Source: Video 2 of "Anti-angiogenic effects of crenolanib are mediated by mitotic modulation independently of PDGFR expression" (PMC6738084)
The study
The authors test what crenolanib, a tyrosine kinase inhibitor designed against PDGF receptors (it also targets FLT3), does to human endothelial cells, tumour cells and fibroblasts in culture, and to tumours and vessels on the chicken chorioallantoic membrane.

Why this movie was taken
It belongs to a Matrigel network-formation assay in which human endothelial cells (HUVEC) and human pericytes are filmed alone or together, with DMSO or crenolanib. From the order of the videos in the text, this one should be HUVEC alone with 5 µM crenolanib, and Video 1 its control; the caption itself gives only the number. Green should be the cell-tracker dye in HUVEC; the paper's descriptions of the dye colours disagree. Red is the pericyte colour in the results text, and no pericytes are expected here. Live confocal imaging, single panel, about 10 h. The supplement says one frame per hour, but the file has 96 frames, so the interval is uncertain. No clock or scale bar.

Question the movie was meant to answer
How do endothelial cells without pericytes move and arrange themselves on Matrigel over time in the presence of crenolanib?

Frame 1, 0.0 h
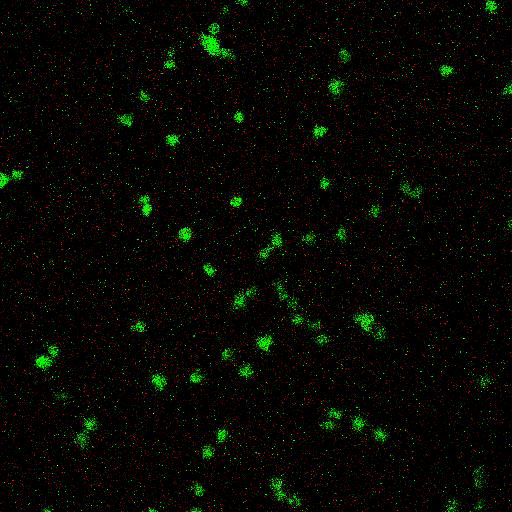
Human umbilical vein endothelial cells (HUVEC) have been seeded on Matrigel, a basement-membrane gel rich in laminin and collagen IV. In other work, endothelial cells on this gel grip it through integrins, spread, send out protrusions and pull on the matrix. Tension in the gel helps neighbours find one another, and within hours they line up into cords that enclose empty meshes. Crenolanib, presumably present here at 5 µM, was designed against PDGF receptors, which pericytes rely on far more than most HUVEC do. Filming endothelial cells without pericytes therefore asks whether the drug affects their own motility and assembly, through low-level PDGF receptors or other kinases, rather than by removing pericyte support.

At this point the cells have not built a network. Most tracker-labelled HUVEC are compact, roughly round and separate, as expected soon after seeding, before much spreading. Some sit in pairs or small clumps, and near the centre several form a loose, broken chain; these contacts may simply reflect how the cells settled. Dimmer cells may hold less dye or lie out of focus. The pericyte channel shows only scattered noise, consistent with HUVEC alone. One frame cannot reveal any drug effect.

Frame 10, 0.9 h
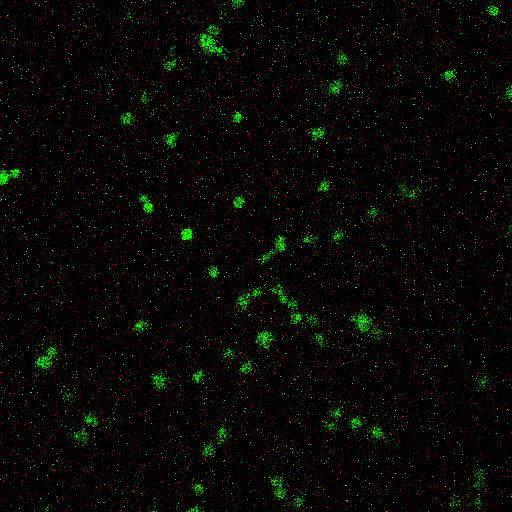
The HUVEC are beginning to draw together locally but remain far from forming a network. Around the central broken chain, cells on the left have shifted right, several on the right have moved left, and some below have risen, mostly by less than one cell diameter. The gap between the chain's upper end and the neighbouring pair has narrowed, and the lower-left partner of the pair above it looks more stretched. These opposing movements argue against simple stage drift.

Slow actomyosin traction transmitted through the gel could explain cells closing in without obvious long protrusions, as could short-range crawling; the gel itself is not visible, so these cannot be separated. Convergence is not universal: a cell at the lower edge has moved away from its clump, and a pair at lower left has spread slightly apart. Most cells stay compact and rounded, perhaps because adhesion and spreading are still early or because crenolanib restrains them, but that requires the control.

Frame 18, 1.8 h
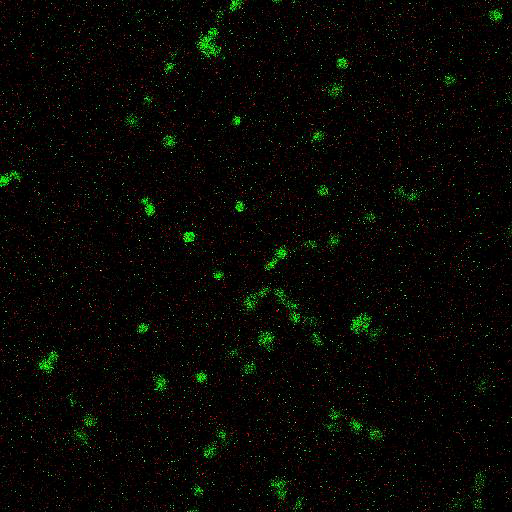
The HUVEC are still drawing together, with the central chain as the focus. After allowing for a slight shared downward drift, its left arm and the rounded cell outside it have moved right, the pair above has descended, cells below have risen slightly, and cells to the right have edged left. The pair's members have also closed up into a short, continuous rod, probably as contact and alignment increase, and the gap between the chain's two arms has narrowed.

This gradual convergence includes cells that stay round and untouched by neighbours, which favours traction carried through the Matrigel over independent crawling, though fine, poorly labelled protrusions could be missed. Elsewhere, the large upper clump has pulled in its lower tail, and a pair on the left has become more compact.

No meshes have formed, and many peripheral cells remain isolated. So the HUVEC can still move and associate under the presumed crenolanib treatment; whether they do so more slowly than controls is unknown. Several fading cells on the right may be leaving focus.

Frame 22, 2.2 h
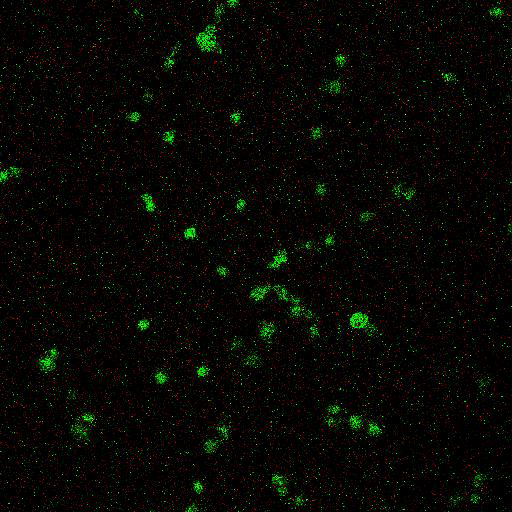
The HUVEC are still contracting toward the central chain, and its left arm has now shortened and thickened while edging closer to the right arm, though a narrow gap still separates the two. After allowing for a slight shared upward drift, the pair above has descended, the cells below and at the chain's lower end have risen, and separate cells on both flanks have edged inward. The nearest cells move most and distant ones barely at all, as expected if actomyosin pulling strains the Matrigel locally, although directed crawling would look similar.

Cell groups are also tightening. The clump right of the chain has changed from lobed to nearly circular, the upper clump is more compact, and the lower-left pair has drawn together, reversing its earlier separation. Cadherin adhesion and cortical tension probably drive this, though a focus shift could contribute to the rounding.

So far the cells compact more than they elongate, and no mesh has formed. Whether crenolanib favours clumping over cord formation cannot be judged without the control.

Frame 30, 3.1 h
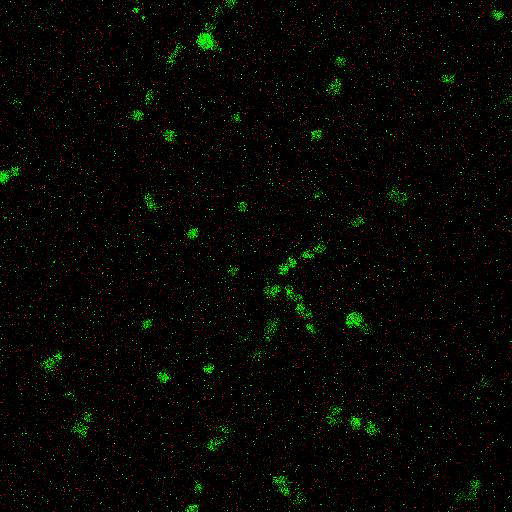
The HUVEC are now arranging into short cords as well as clumps. The pair above the central chain and the two cells to its upper right have closed their gaps into a nearly straight file of four, aimed at the chain's apex. The chain's right arm has also straightened. Both are still beaded rows of short cells, so alignment here comes mainly from cells being drawn into line, with little elongation.

Convergence continues steadily. Cells on the left flank have moved right, the right-hand clump and the cells beyond the new file have moved inward, and distant upper cells have hardly shifted. This again fits contractile strain in the Matrigel, which could also guide crawling along the same lines. The cell below the chain has lengthened toward it, probably through traction or early spreading.

The left arm has rounded up and remains narrowly separated from the right. No mesh has closed, and a drug effect still cannot be judged without the control.

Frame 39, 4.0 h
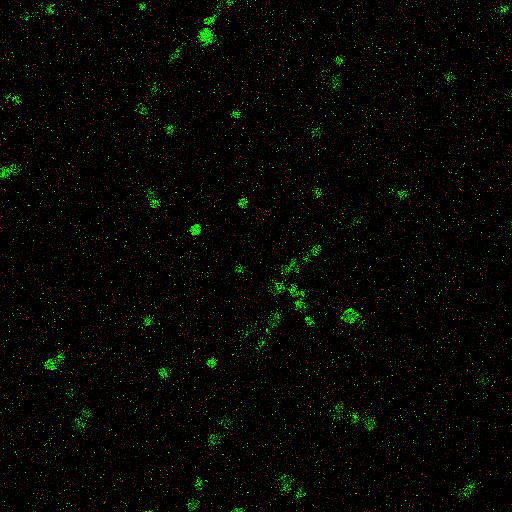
The HUVEC are still being drawn inward, and their short cords are contracting as they converge. After allowing for a shared upward drift, the file of four has descended, its outermost cell moving most, so the file is shorter and its lower cells are bunched together. The chain's right arm has also shortened, while the left arm has edged closer to both strands. These cords are tightening instead of stretching into long, thin links, probably through cell contractility combined with adhesion.

The elongated cell below and its dimmer neighbour have risen together, and faint signal now spans the gap between them. They may be forming a third strand, though focus changes could reveal such a link. Separate cells on both flanks continue inward, which again fits traction through the Matrigel.

In the upper left, a loose pair has shifted toward the large upper clump, suggesting a second, weaker centre of attraction. Beyond it, a short strand in the corner and a pair at the left edge have brightened in place, so these cells are probably entering the focal plane and are not newly arrived by crawling. Most outlying cells remain round and no mesh has closed; a possible crenolanib contribution remains unresolved.

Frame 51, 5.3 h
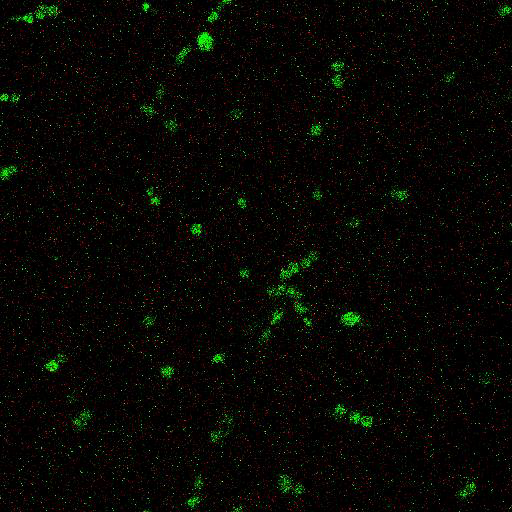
The HUVEC are consolidating their central strands around a shared hub. The chain's left and right arms now form a nearly continuous arch, although that junction is still faint and intermittent. The file above has shortened further, its outer cell descending more than its inner ones. Below, the two aligned cells have risen and closed up, the lower moving farther, so a third strand points at the hub across a persisting gap. Two isolated round cells to the left have also moved inward, consistent with traction through the Matrigel.

Other local centres are tightening too: the lower-right trio is shorter, and an upper pair has drawn together. The large upper clump's lower-left neighbour has come closer and the loose pair beyond follows, strengthening the case for a second centre. Its upper strand, however, has pulled away, perhaps drawn by cells outside the field.

The HUVEC gain alignment and probably cell-cell adhesion, but they still lack long protrusions or closed meshes. Sparse cells or crenolanib could each limit bridging.

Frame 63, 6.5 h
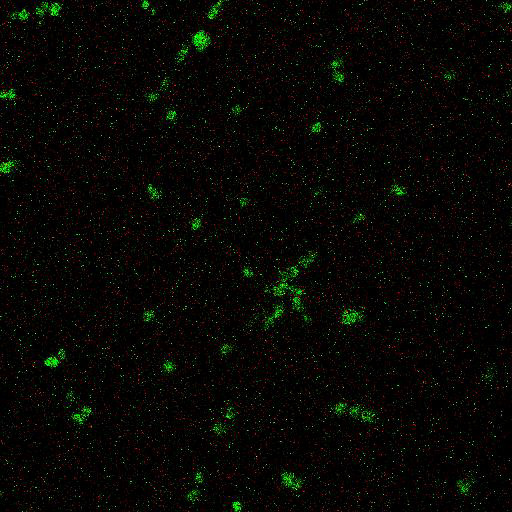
The HUVEC at the centre have now joined two strands into one branched junction, while the upper file begins to part in its middle. The file's inner pair has reached the arch, probably allowing cadherin contacts, but a gap has opened behind it, leaving only faint signal to the outer pair. The left arm has bunched into the hub. Below, the third strand's two cells have closed into a nearly continuous rod, its outer cell moving more, and the gap to the hub has narrowed but persists. After allowing for a shared upward drift, the round cell beyond the strand and the nearest isolated cell left of the hub have also moved inward, as traction through the Matrigel would predict, but most cells farther out now hold their distance.

The second centre is strengthening. All three loosely spaced cells below the large upper clump have moved toward it, while the clump has shifted slightly toward them. Separate pairs at the left and bottom have compacted into single clumps, whereas the strand in the upper-left corner has split into two groups, perhaps under competing pulls.

HUVEC can therefore form a branch point under the presumed crenolanib treatment, but the short strands enclose no mesh.

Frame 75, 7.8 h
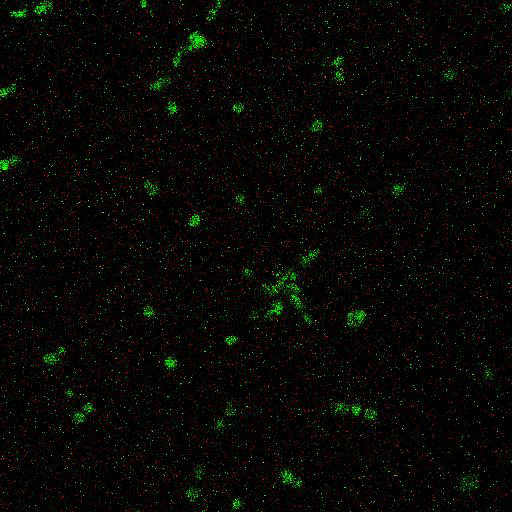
The HUVEC are reshaping the central junction, and the upper file has now parted. Its inner pair has sunk into the hub while its outer pair has stayed put, widening the gap between them to about one cell diameter. Contraction there probably exceeded the strength of the cell-cell contacts. The right arm has instead become straighter and more continuous, perhaps because its cells elongated under tension. The lower strand has shortened into a clump still separate from the hub, and the round cell beyond it keeps approaching, by nearly one diameter.

That cell is now the exception, because most isolated cells hold their distance. The clump right of the hub and a dim cell farther up on that side have moved outward by over half a diameter. With the file's outer pair cut off, tension on that side may have dropped and let strained Matrigel recoil, or other cells may be pulling.

The second centre is lining up: the pair below the large upper clump has fused into one elongated group and risen toward it. A faint link now joins the clump to its nearest neighbour, although their centres have moved slightly apart, so this link is probably being stretched. Most outlying HUVEC remain round and no mesh encloses; sparse seeding or crenolanib could explain both.

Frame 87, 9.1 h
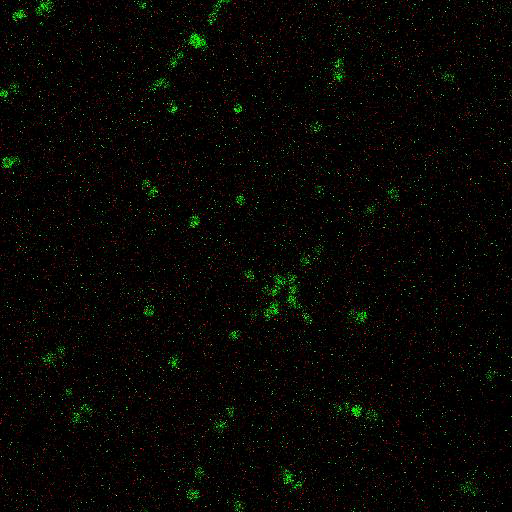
The HUVEC are now remodelling existing groups more than building a network, and their cell-cell links remain unstable. At the hub, the upper part of the right arm has bunched into rounder units while its tip stays put across a thinning link, so its continuity did not last. The detached outer pair above has loosened from a rod into two dimmer cells, the outer one moving about half a diameter farther from the hub. Gel recoil after the file parted could explain this, or cortical tension outcompeting weak junctions; focus loss or bleaching probably adds to the dimming.

Inward movement is slight: the round cell beyond the lower clump and two isolated cells to the left have edged closer, while the right-hand clump has drifted a little farther out. In the upper right, two dim cells continue a slow approach to each other, one moving toward the hub and the other away from it, so they may be pulling on one another.

The second centre remains aligned, and its upper strand has descended toward the large clump. That clump has broadened across the line of the cord, and the faint link to its lower neighbour has faded although the two have not moved apart, so alignment is outlasting visible contact. No mesh encloses, and sparse cells or crenolanib remain possible explanations.

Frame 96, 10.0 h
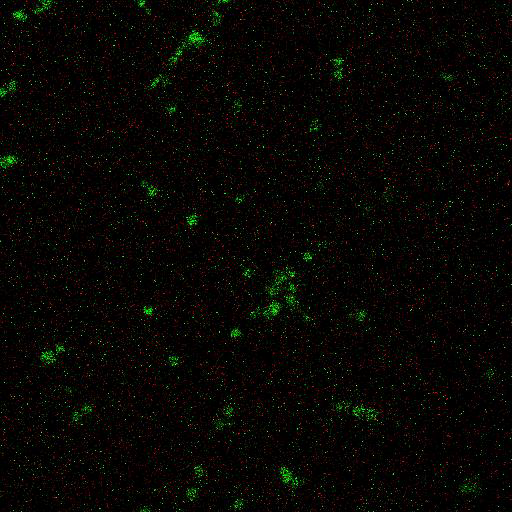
The HUVEC are still rearranging within their local groups, but there is no net convergence: after allowing for a slight upward drift, isolated cells have barely moved, and even the round cell beyond the lower clump has slowed. At the second centre, the large upper clump and the groups below it stay in line, and the lowest group has lengthened slightly. A thin link to the clump's lower neighbour reappears only at the very end, too briefly to count as a lasting contact. The upper strand has also just broken up, leaving one cell detached above the clump. Residual strain in the Matrigel may keep these cells aligned while contacts come and go.

At the hub, the lower clump now nearly touches the left and right arms, and a faint cell beside it joins it in a short strand aimed at the round cell beyond. The outer pair remains detached and its outer cell has almost faded out. The two upper-right cells stay close together but have dimmed strongly, probably through focus loss added to bleaching.

Over 10 h, these HUVEC have moved, clustered and made short, unstable cords without visibly closing a mesh. The presumed control movie forms much longer cords of elongated cells, but from about twice as many cells, so crenolanib and sparse seeding remain unseparated.

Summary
HUVEC on Matrigel probably pull on the gel through integrins and actomyosin, and gel strain helps bring neighbours together before cadherin contacts hold them. At 0.0 h most cells were round and separate, with a loose chain at the centre. The chain drew in cells around it, nearer ones most strongly and fastest from about 1.8 to 3.1 h, and by 4.0 h short beaded strands pointed at a common hub. The upper file joined the hub at 6.5 h, but was already thinning in its middle; by 7.8 h it had parted, its inner cells sinking in and its outer pair left behind. A second centre, around the large upper clump, drew its neighbours into line, with only a faint, intermittent link to the clump. Net convergence had ended by 7.8 h, although one round cell kept approaching until 9.1 h. The system thus went from scattered cells to clumps and short, unstable cords, with little elongation and no visibly closed mesh. Many outlying cells stayed round and alone.

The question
Partly answered. Assuming this is the crenolanib video, HUVEC without pericytes still moved, converged (0.0 to 4.0 h), aligned and made a branch (6.5 h), so crenolanib did not abolish their motility or association. The arrangement stayed fragmentary, as 7.8 and 10.0 h show. In Video 1, the presumed DMSO control, HUVEC merged into thick cords of elongated cells, the longest about three times the longest group here at 10 h, and they kept moving to the end, though without a lasting closed mesh. That difference fits a drug effect but cannot prove one: the control field starts with about 135 labelled cells against about 70 here, and in other work isolated clusters form on Matrigel when seeding is too sparse (PMC6834294). Matched density and replicates are needed. Focus loss, uncertain frame interval and a tracker that may miss thin protrusions also limit measurement of speed and connectivity.

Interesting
1. Untouched round cells move toward the hub. The nearest on the left covered almost three cell diameters by 4.0 h and stopped near 6.5 h; the one below covered almost five by 9.1 h. The shift fades with distance from the hub, which probably reflects traction through the gel, though crawling is possible (moderate confidence). HUVEC and gel move together in other Matrigel movies (PMC6834294). Beads in the Matrigel would separate gel movement from crawling, and blebbistatin would test the need for contractility.

2. The clump right of the hub moves inward until about 4.0 h, holds until 6.5 h, then moves outward by almost one diameter by 9.1 h. A dim cell farther up on that side also moves outward, and the detached file's outer cell follows by 9.1 h. The upper file parts over the same period, so stored gel tension may have been released, or another centre may pull (low to moderate confidence). Bead tracking with laser cutting of a strand would test for recoil.

3. The cells cluster but hardly elongate, and links break while alignment persists. Cortical tension may outcompete adhesion and spreading, through crenolanib, low density or reduced viability (low confidence about cause). The late dimming is weak evidence of poor viability, because the control's signal also falls by about half; bleaching or dye loss is likely, with extra focus loss on the right. Membrane and VE-cadherin labels, a viability dye, and dose and density series with DMSO would separate these.

